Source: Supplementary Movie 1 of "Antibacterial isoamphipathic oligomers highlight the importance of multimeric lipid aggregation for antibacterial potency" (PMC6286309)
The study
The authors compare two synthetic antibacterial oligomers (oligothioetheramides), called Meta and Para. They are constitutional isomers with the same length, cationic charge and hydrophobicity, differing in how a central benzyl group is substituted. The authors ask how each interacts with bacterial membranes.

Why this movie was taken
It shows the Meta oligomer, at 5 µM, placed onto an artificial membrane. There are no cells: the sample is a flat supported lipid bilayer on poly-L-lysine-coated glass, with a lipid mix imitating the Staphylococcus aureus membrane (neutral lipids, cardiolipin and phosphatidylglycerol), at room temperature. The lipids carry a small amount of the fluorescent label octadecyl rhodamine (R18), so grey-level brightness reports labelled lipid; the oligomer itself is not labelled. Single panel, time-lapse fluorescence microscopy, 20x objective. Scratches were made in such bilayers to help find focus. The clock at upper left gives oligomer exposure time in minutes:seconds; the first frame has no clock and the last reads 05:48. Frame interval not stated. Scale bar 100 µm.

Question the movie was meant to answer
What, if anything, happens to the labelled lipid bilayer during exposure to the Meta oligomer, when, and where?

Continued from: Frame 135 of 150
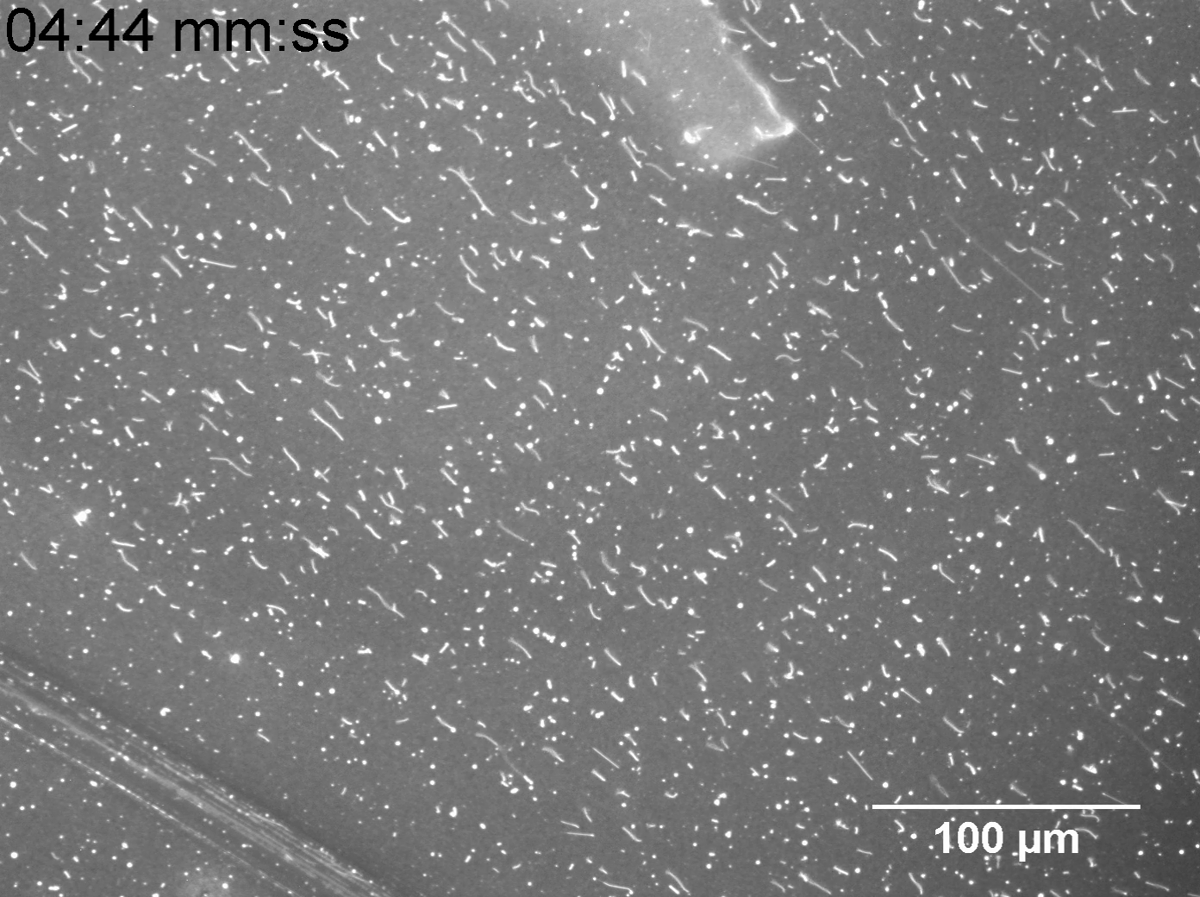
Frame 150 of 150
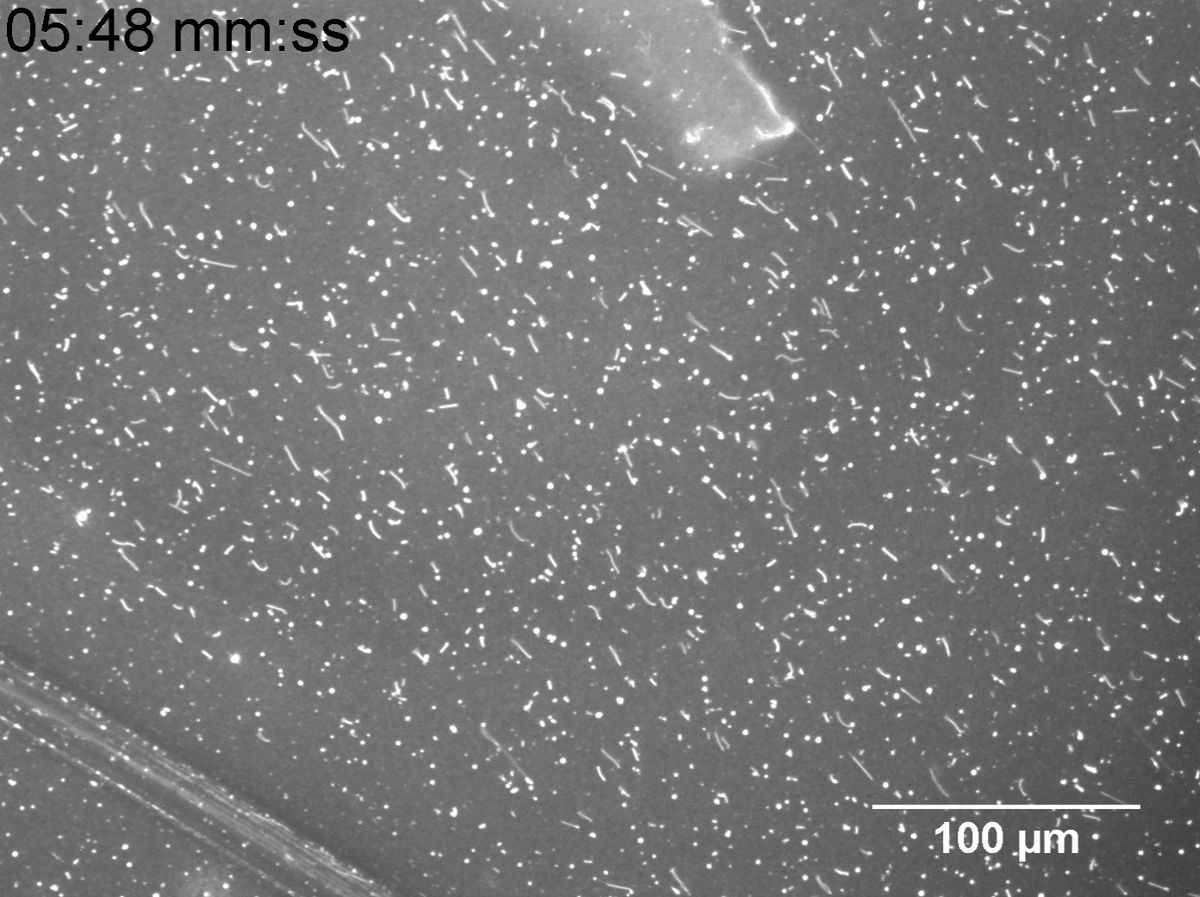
The bilayer's exported lipid keeps condensing. The long, faint thread shows how: after 04:44 a bright knot gathers on it and it shortens from about 50 µm to about 20 µm by 04:51 and under 10 µm by 04:53, ending as a compact bright body at its root. Across the open sheet, about a quarter of the tubules lose more than half their length and become hooks or bright spots at the same sites, while most of the rest persist nearly unchanged. Their shared lean weakens, so fading flow may contribute, but visible retraction shows that reorientation alone is not the whole story. The asymmetry that favoured thin tubes may also be relaxing as Meta redistributes between leaflets. The R18 signal held in protrusions does not fall, so lipid is being repacked into compact bodies rather than reabsorbed.

The filled scratch now carries streaks up to about 25% brighter than the sheet beside a dimmer margin, the folded patch keeps brightening, and no holes open. Through 05:48, the response to Meta is therefore rapid budding and tubulation within seconds across the sheet, then slower edge spreading and compaction, without visible gross lipid loss. Nanometre-scale pores remain untested.

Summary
The system is a supported lipid bilayer imitating the *S. aureus* membrane. Its R18-labelled lipids reveal remodelling, while Meta itself is unseen. Before exposure the sheet was continuous and cut only by a scratch. From 00:04 lipid gathered into puncta across the open membrane, and by 00:17 some were short rods. By 00:50 many had become flexible, rooted tubules, later commonly up to about 20 µm long and swung together, probably by flow. Total tubule length kept rising until about 02:45, then held until about 03:50.

From about 02:00 to 03:46 lipid spread over the scratch, each edge advancing at just under 0.1 µm per second or slower. The filled groove then became brighter than the sheet, beside a dimmer margin. After about 04:00 many tubules condensed into hooks or compact spots, while others stayed extended; the lipid held in protrusions did not visibly decrease.

Meta probably binds anionic lipid and inserts into the upper leaflet, giving it excess area. A sheet pinned to its support can release that area by budding into solution or, at a free edge, by spreading. Short antimicrobial peptides also raise tubules from supported bilayers (PMC8537239). No holes or gross lipid loss were visible.

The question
Yes: during Meta exposure the bilayer rapidly forms protrusions across the whole field, without needing the scratch as a starting point. Frame 1 gives the baseline, frame 12 (00:17) early budding, frame 71 (02:25) extended tubules, frame 96 (03:20) the nearly filled scratch, and frame 150 (05:48) many compact spots.

The movie answers what, when and where clearly at micrometre scale, but the cause only partly. It has no untreated control and no labelled oligomer. The companion Para movie on the same kind of bilayer also shows protrusions, compaction and scratch filling, so these are not specific to Meta; there, small dark spots also open in the sheet by about 5 minutes, and none appear here. A Para movie with a different lipid label still forms spots, so R18 is not required, at least for Para. The movie cannot show leaflet asymmetry, nanometre pores or permeability, or whether bacteria respond likewise. Overall dimming cannot be read as lipid loss, because illumination varied and bleaching is possible.

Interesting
1. The scratch fills with lipid and ends up to about 25% brighter than the sheet, while tubules longer than about 6 µm are almost absent within 25–40 µm of it (frames 96 and 150). A free edge may absorb excess area that would otherwise bud. I am confident about the filling and the sparse zone, and unsure of the cause. Test: scratch bilayers with and without Meta, then map tubule length against distance from the edge. Photobleaching recovery in the filled scratch would show whether it is a continuous fluid bilayer.

2. Tubules compact late, and two long ones visibly collapse onto their roots within seconds (a 30 µm tube at 02:54–02:58 and a 50 µm thread at 04:44–04:53), leaving bright bodies. Meta crossing to the lower leaflet could relax the asymmetry, but weaker flow or a lost attachment could also release a tense tube. Confidence is high for the collapses, low for the mechanism. Test: confocal z-stacks under controlled flow, Meta washout and leaflet-specific quenching.

3. A bright, angular patch with a sharp rim appears from about 01:24 and keeps brightening, to about a quarter above its surroundings. It may be a folded or second membrane sheet, formed locally or carried in; confidence is low. Test: confocal or interference microscopy, and repeats counting such patches with and without Meta.

